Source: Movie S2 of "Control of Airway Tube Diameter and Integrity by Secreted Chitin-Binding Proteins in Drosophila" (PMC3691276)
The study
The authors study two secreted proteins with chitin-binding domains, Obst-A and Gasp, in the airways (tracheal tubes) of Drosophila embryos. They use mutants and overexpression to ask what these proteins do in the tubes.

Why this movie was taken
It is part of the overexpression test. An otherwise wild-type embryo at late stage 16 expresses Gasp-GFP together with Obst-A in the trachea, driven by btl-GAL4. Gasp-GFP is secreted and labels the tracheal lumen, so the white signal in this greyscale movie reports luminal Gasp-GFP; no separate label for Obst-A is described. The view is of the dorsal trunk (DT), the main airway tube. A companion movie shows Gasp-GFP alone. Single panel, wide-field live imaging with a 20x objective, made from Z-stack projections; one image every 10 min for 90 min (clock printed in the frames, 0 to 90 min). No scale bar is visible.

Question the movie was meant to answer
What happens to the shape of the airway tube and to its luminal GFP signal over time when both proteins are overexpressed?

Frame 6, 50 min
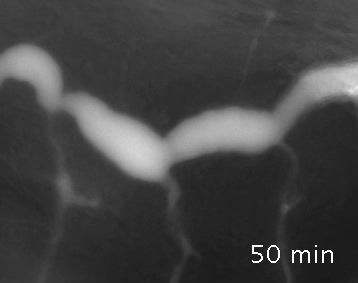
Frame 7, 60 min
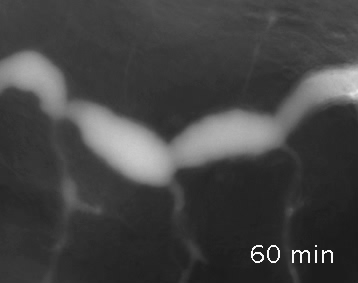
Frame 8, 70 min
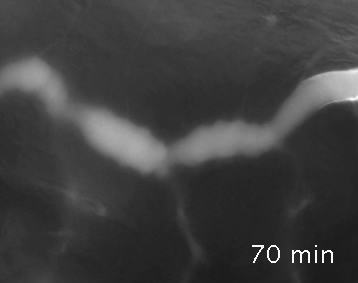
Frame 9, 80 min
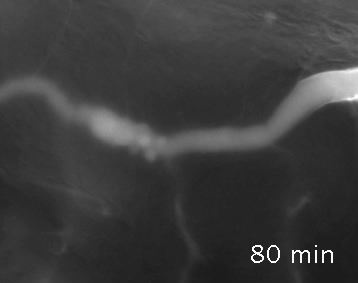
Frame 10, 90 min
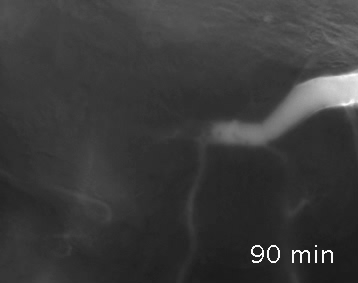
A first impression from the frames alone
The surviving segment shortens abruptly and drags the connective base with it. Between 80 and 90 min the lumen ends bluntly near the middle connective, the connective's base moves toward the third junction, and its distal part moves much less. The third-junction region is fairly stationary, so whole-embryo drift does not explain the shortening. Inference: the trunk stored axial tension that was released when it tore or detached. A trunk under tension despite a winding course would be notable, because winding usually suggests excess length. Local muscle contraction or a dive in depth remains possible.

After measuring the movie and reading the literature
Collapsing fly airway segment suddenly shortens, moving its branch
In one fly embryo overloaded with two airway matrix proteins, one collapsing stretch of the main airway became over a third shorter between two images and carried the base of a side branch with it; lengthwise pull in the tube is one plausible cause, but neither tension nor a tear was tested.

The decisive tests come first, because none can be run: no cut, no membrane label, no fast frames, no paralysed embryo and no 3D data. Everything below is 1 event in 1 of 1 double-overexpressing embryos.

The movement is real. From 80 to 90 min the trunk between the middle and third connectives shortens from about 101 to 63 px along its edges, or 98 to 59 px along its centre, after losing only about 4-8 px in each of the two earlier steps. The middle connective's base moves about 31 px right and 15 px up; background patches move 5 px or less. Automatic tracking disagreed at the changed junctions, but its matches fall off the visible structures. In the one control movie junction spacing only grows slowly.

The first reader's account of the connective needs a correction, and so did mine. Its distal kink also moves, about 11 px along the branch, and its length from kink to trunk centre does not increase (115.5 to 109.3 px). It had straightened one frame earlier and then travelled along its own axis. It was displaced, but not visibly stretched.

The order of events fits a tube becoming taut. The dilated segment narrows from 48 to 21 px by 80 min while the trunk straightens, path/chord 1.150 to 1.094. Then it shortens at constant width. If tension was released, deflation may have created it, so a winding tube under stored tension is not required.

Several measurements go against simple recoil. The trunk beyond the third junction shifts left and down, not right. A faint strand continues beyond the blunt end, so GFP loss is not loss of tube. The rise in GFP per length is partly shared by the right trunk. I put tension release at about 0.4, plain axial collapse at 0.33, local muscle contraction at 0.17, depth at 0.07 and misidentification at 0.03. A true tear is about 0.2, within the first.

The paper reports that these tubes collapse during liquid clearance and suggests altered matrix mechanics. Fig. 7 counts dilations only; Figs 3, 6 and S4 concern mutants. Elastic axial matrix resistance and broken trunks in dumpy mutants, proposed rupture in apnoia and gaps in Osiris mutants are known. What remains new is one segment's shortening and the axial displacement of its branch; the cause is open.

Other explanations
1. Axial collapse without stored tension or a tear (~0.33). For: the source reports collapse; the trunk narrowed from 60 min; a faint strand remains; the posterior trunk did not recoil. Against: only ~4-5 px was lost in each of the two earlier steps, then ~38 px. With 10 min frames, a fast collapse fits as well. 1 of 1 event is compatible with it.
2. Muscle twitch or local body contraction (~0.17). For: common at late stages, and no later frame tests recovery. Against: background patches and the third-connective hook move <=5 px. Local contraction is not excluded.
3. Dive in depth (~0.07). Pure tilt would need about 51-53 degrees (100.8 to 63.0 px; 98.3 to 59.1 px). Edge gradient did not worsen, 0.105 to 0.115, but the movie is a Z-projection and the segment was already blurred. The unchanged connective length no longer argues against it.
4. Misidentified connective or stage drift (~0.03). The connective overlaps its earlier course distally and the background is nearly fixed.

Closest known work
Nearest opened: PMC3691276 (source): same embryo, same collapse. Left as new: a 37-40% shortening of one segment and axial displacement of its connective, in one embryo.
PMC10597583 (passages read): luminal matrix as elastic resistance to axial elongation (citing Dong et al. 2014, not opened); dumpy olvR embryos with twisted and broken trunks in late stage 17 (citing Bokel 2005, not opened). Differs: loss of function; tension not measured directly.
PMC6333334 (passages read): apnoia larvae have short, twisted trunks; rupture from axial force imbalance is proposed. Differs: larvae, mutant, rupture inferred.
PMC9870157 (passages read): Osi9+15+19 mutants have one or two tracheal gaps at late stage 17 with broken adherens junctions. Differs: no segment retraction in what I read.
PMC13260368 (passages read): cutting trunk-to-epidermis protrusions gives recoil toward the trunk. Differs: earlier stage; trunk itself not cut.
PMC10366990: search result only, recoil protocol.

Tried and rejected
My earlier claim that the connective was lengthened is withdrawn: measured between its own kink and the trunk centre it did not lengthen. Automatic patch tracking of the middle base in frame 10 gave 123.4 px with correlations of 0.81 and 0.97, contrary to shortening; I reject it because the matched points, (169,146) and (292,136), do not lie on the junctions visible in that frame. The lower cusp match (10,-9), correlation 0.93, likewise disagrees with the upper bend (0,-2) and seems to slide along the sloping edge; taken at face value it would make the remaining segment longer by about 17 px relative to my landmark, i.e. a shortening of roughly 20%. The same tracker gave correlations >=0.96 on the control. GFP leak: haze left of the break 62, 64, 61, 62 grey levels, no rise. Bleaching: rejected, the right trunk stays bright. Whole-trunk path/chord in frame 10 covers a shorter stretch and is not comparable. Ten searches found no report of this retraction; an eleventh was refused.

